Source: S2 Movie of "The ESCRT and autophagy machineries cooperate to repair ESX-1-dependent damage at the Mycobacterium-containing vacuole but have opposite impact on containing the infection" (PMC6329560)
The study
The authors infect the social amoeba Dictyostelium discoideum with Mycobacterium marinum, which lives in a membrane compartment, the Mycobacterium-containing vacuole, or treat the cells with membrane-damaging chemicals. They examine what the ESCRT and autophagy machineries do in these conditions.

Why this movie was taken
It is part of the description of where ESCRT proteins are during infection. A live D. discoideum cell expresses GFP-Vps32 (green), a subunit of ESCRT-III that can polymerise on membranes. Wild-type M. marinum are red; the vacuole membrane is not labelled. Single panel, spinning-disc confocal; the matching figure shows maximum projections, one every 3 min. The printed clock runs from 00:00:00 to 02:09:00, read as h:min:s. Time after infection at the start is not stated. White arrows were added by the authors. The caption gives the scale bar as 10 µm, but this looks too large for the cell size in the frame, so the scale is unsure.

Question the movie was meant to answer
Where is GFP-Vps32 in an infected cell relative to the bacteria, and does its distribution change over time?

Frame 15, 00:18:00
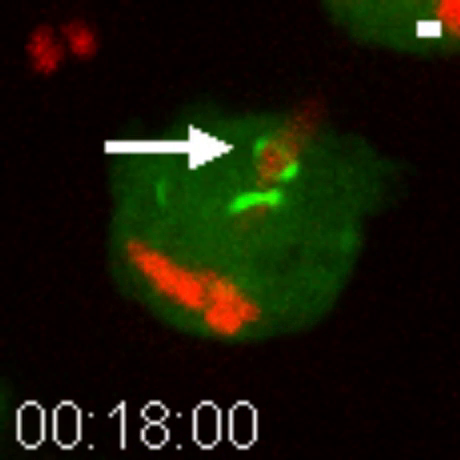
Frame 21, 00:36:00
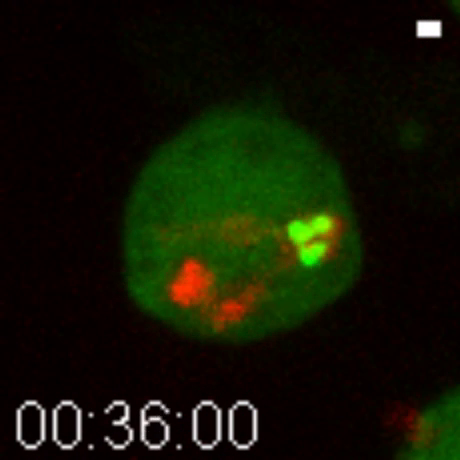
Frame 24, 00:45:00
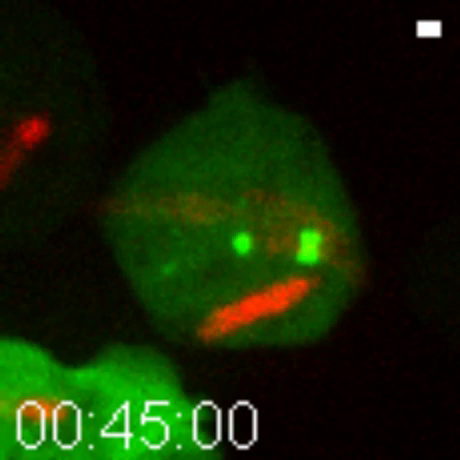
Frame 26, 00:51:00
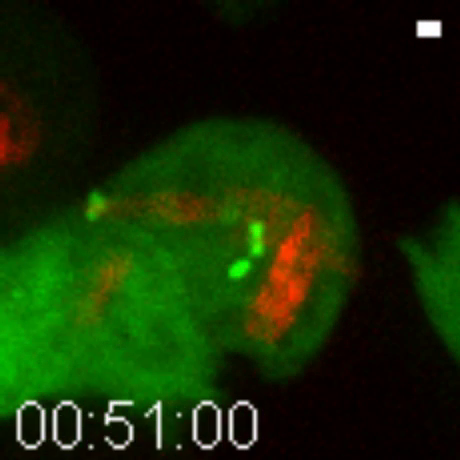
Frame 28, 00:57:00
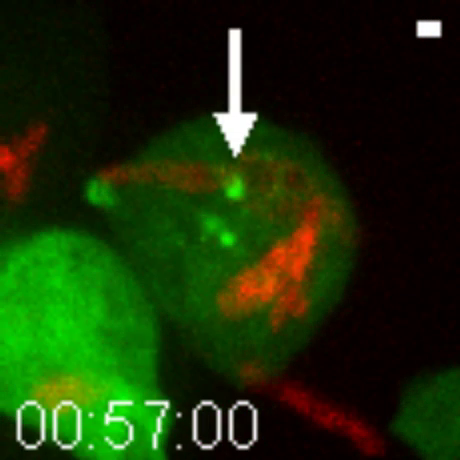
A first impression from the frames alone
The dim file swings across the cell just as the largest early Vps32 burst forms, then stays locked as a strut between two cell corners. Up to 00:27 the dim rod points to the upper margin and only its outer end is seen to reach the cell edge. By 00:33 the file lies diagonally across the cell, and by 00:36 it is nearly horizontal with inner rods in view. It then keeps roughly that orientation for over 90 min, mostly with an end at each of two pointed cell corners, while the bright bundle keeps swinging. The notes put the more than threefold rise in Vps32 between 00:30 and 00:33, inside this swing. Inference: movement of a long rigid file, or its wedging between two cortical sites, may tear vacuole membrane and trigger ESCRT-III, so mechanical strain would add to chemical damage by ESX-1. The large swing also makes the identity of 'outer' and 'inner' rods before and after it uncertain.

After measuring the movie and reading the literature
Bacterial file swings; repair signal just fluctuates
In one amoeba a line of bacteria swings about 160 degrees and then stays put, but only one of seven surges of a membrane-repair protein came with a large swing, so the movie gives no evidence that swinging tears the vacuole.

The tests that would settle this claim cannot be run here: there is no z-stack, no vacuole marker, no faster imaging and no second measurable cell. The test that can be run, whether Vps32 rises when the file turns, came out against it.

Mycobacterium marinum damages the vacuole it lives in, and the host assembles ESCRT-III, including Vps32, on the damaged membrane. The first reader saw a dim file of bacteria swing just as a large Vps32 burst formed, then stay fixed like a strut, and proposed that movement or wedging tears the vacuole.

The movement is real in this one cell. The outer tip turned from 36 degrees at 0:21 to 196 at 0:39. From 0:39 the axis stayed at 162 +/- 15 degrees in 29 of 31 frames, by eye mostly between two cell corners. The file is about as long as the cell, so it may simply fit that way; this is inference.

The burst is less special than described. Vps32 rose 4.1-fold from 0:30 to 0:33, but out of a trough. It had been almost as high at 0:00 and 0:18, and was highest at 1:27.

Over 40 steps, turning and Vps32 change were unrelated (rho -0.08, p = 0.62). Vps32 rose more than 1.5-fold in 1 of 6 large turns and in 6 of 34 other steps. The fastest turn brought no rise. A rise of the same size, 1:12 to 1:21, came with the file nearly still. With only six large turns a weak effect could be missed.

The view of the file also changed during the same step. Dim red inward of the outer rod rose about fourfold, even with green masked, and the outer rod looked longer and dimmer, as if lying flat. This could have brought Vps32 into view. But it also rests on one coincidence: before 0:33 Vps32 was often high with little inner red, and total red showed no lasting rise. A thin Vps32 arc at 0:30 seems to grow in place. I therefore treat changing view as a partial confound.

Fig 2E of the paper ends one frame before the event. Its text reports sliding rings, and fewer cells show Vps32 without ESX-1. A later study shows Vps32 on such vacuoles changing within minutes, dependent on EsxA/EsxB. I found no report of rod rotation triggering ESCRT.

Verdict: the swing and alignment are seen; the fluctuating repair signal is of a known kind; cause is untested, and the proposed link has one coincidence in its favour.

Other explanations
1. The swing brings hidden Vps32 into the imaged depth: about 0.25. For: inner dim red appears in the same step (x3.8-4.1), and the outer rod goes from short and bright to longer and dimmer, as a rod lying down would. Against: total red does not stay up, so the inner rods may simply have separated from the bright bundle, and red overlap cannot hide green. Before 0:33 Vps32 was often high with little inner red, and the two were unrelated (n = 11, rho -0.14, p = 0.69). Over all 16 frames rho is 0.55, p = 0.03, but step changes give 0.39, p = 0.15, and 0.25, p = 0.38, without the 0:33 step. So this too rests on one coincidence.
2. Swing or wedging tears the vacuole: about 0.08. For: one overlap in time. Against: 1 of 6 large turns had a rise, the fastest had none, and 6 of 7 rises had small turns.
3. Gain, bleaching or splice artefact: below 0.02. Cytosol is 57-63 over 0:24-0:39 and the clock is continuous.
For the lock: a file about as long as the cell fits best along one diameter (inference). Anchoring at the cortex or in an exit structure is possible; no actin marker was imaged.

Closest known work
Nearest: PMC13712727 (opened). GFP-Vps32 on M. marinum vacuoles in the same amoeba, imaged every 5 min, changes size and place within minutes and needs EsxA/EsxB. Same: fluctuating bouts. Left as new: only a one-cell description of a file swinging and then staying aligned.
PMC6329560 (source, opened): same cell; rings and ESX-1 dependence, not the swing.
PMC10181826 (opened): cites lowered membrane tension recruiting ESCRT-III after osmotic shock; a physical trigger, not rod movement.
PMC6282207 (opened): ESCRT on M. tuberculosis phagosomes and silica; no rod movement in passages read.
PMC10642369 (keyword search inside; abstract): M. tuberculosis cords compress nuclei; not vacuole tearing.
PMC5767268 (opened): review covering the ejectosome.
PMC13762749 (abstract only): ESCRT-III and tension at large plasma membrane wounds.

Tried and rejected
My own first explanation, that the burst is mainly an artefact of hidden bacteria coming into view, was lowered after the extra test in a check. First cell segmentation merged neighbours after 0:48. A coding fault emptied some dim-red masks; corrected in a check. PCA angles contaminated by the bright bundle at 1:12-1:30 were replaced by hand-placed ends; the earlier 35-step test gave the same answer (rho 0.09, p = 0.60; lag of one step 0.09, p = 0.64). Outer-rod lengths at 0:42-0:45 fell below threshold and were not used. S3 angle test abandoned. One of four bleed-through test spots missed its target. Not possible here: z-stack, vacuole marker, faster frames, many cells, ESX-1 mutant movie. S1 and S4-S8 were not opened: no live Vps32 with bacteria, by caption.

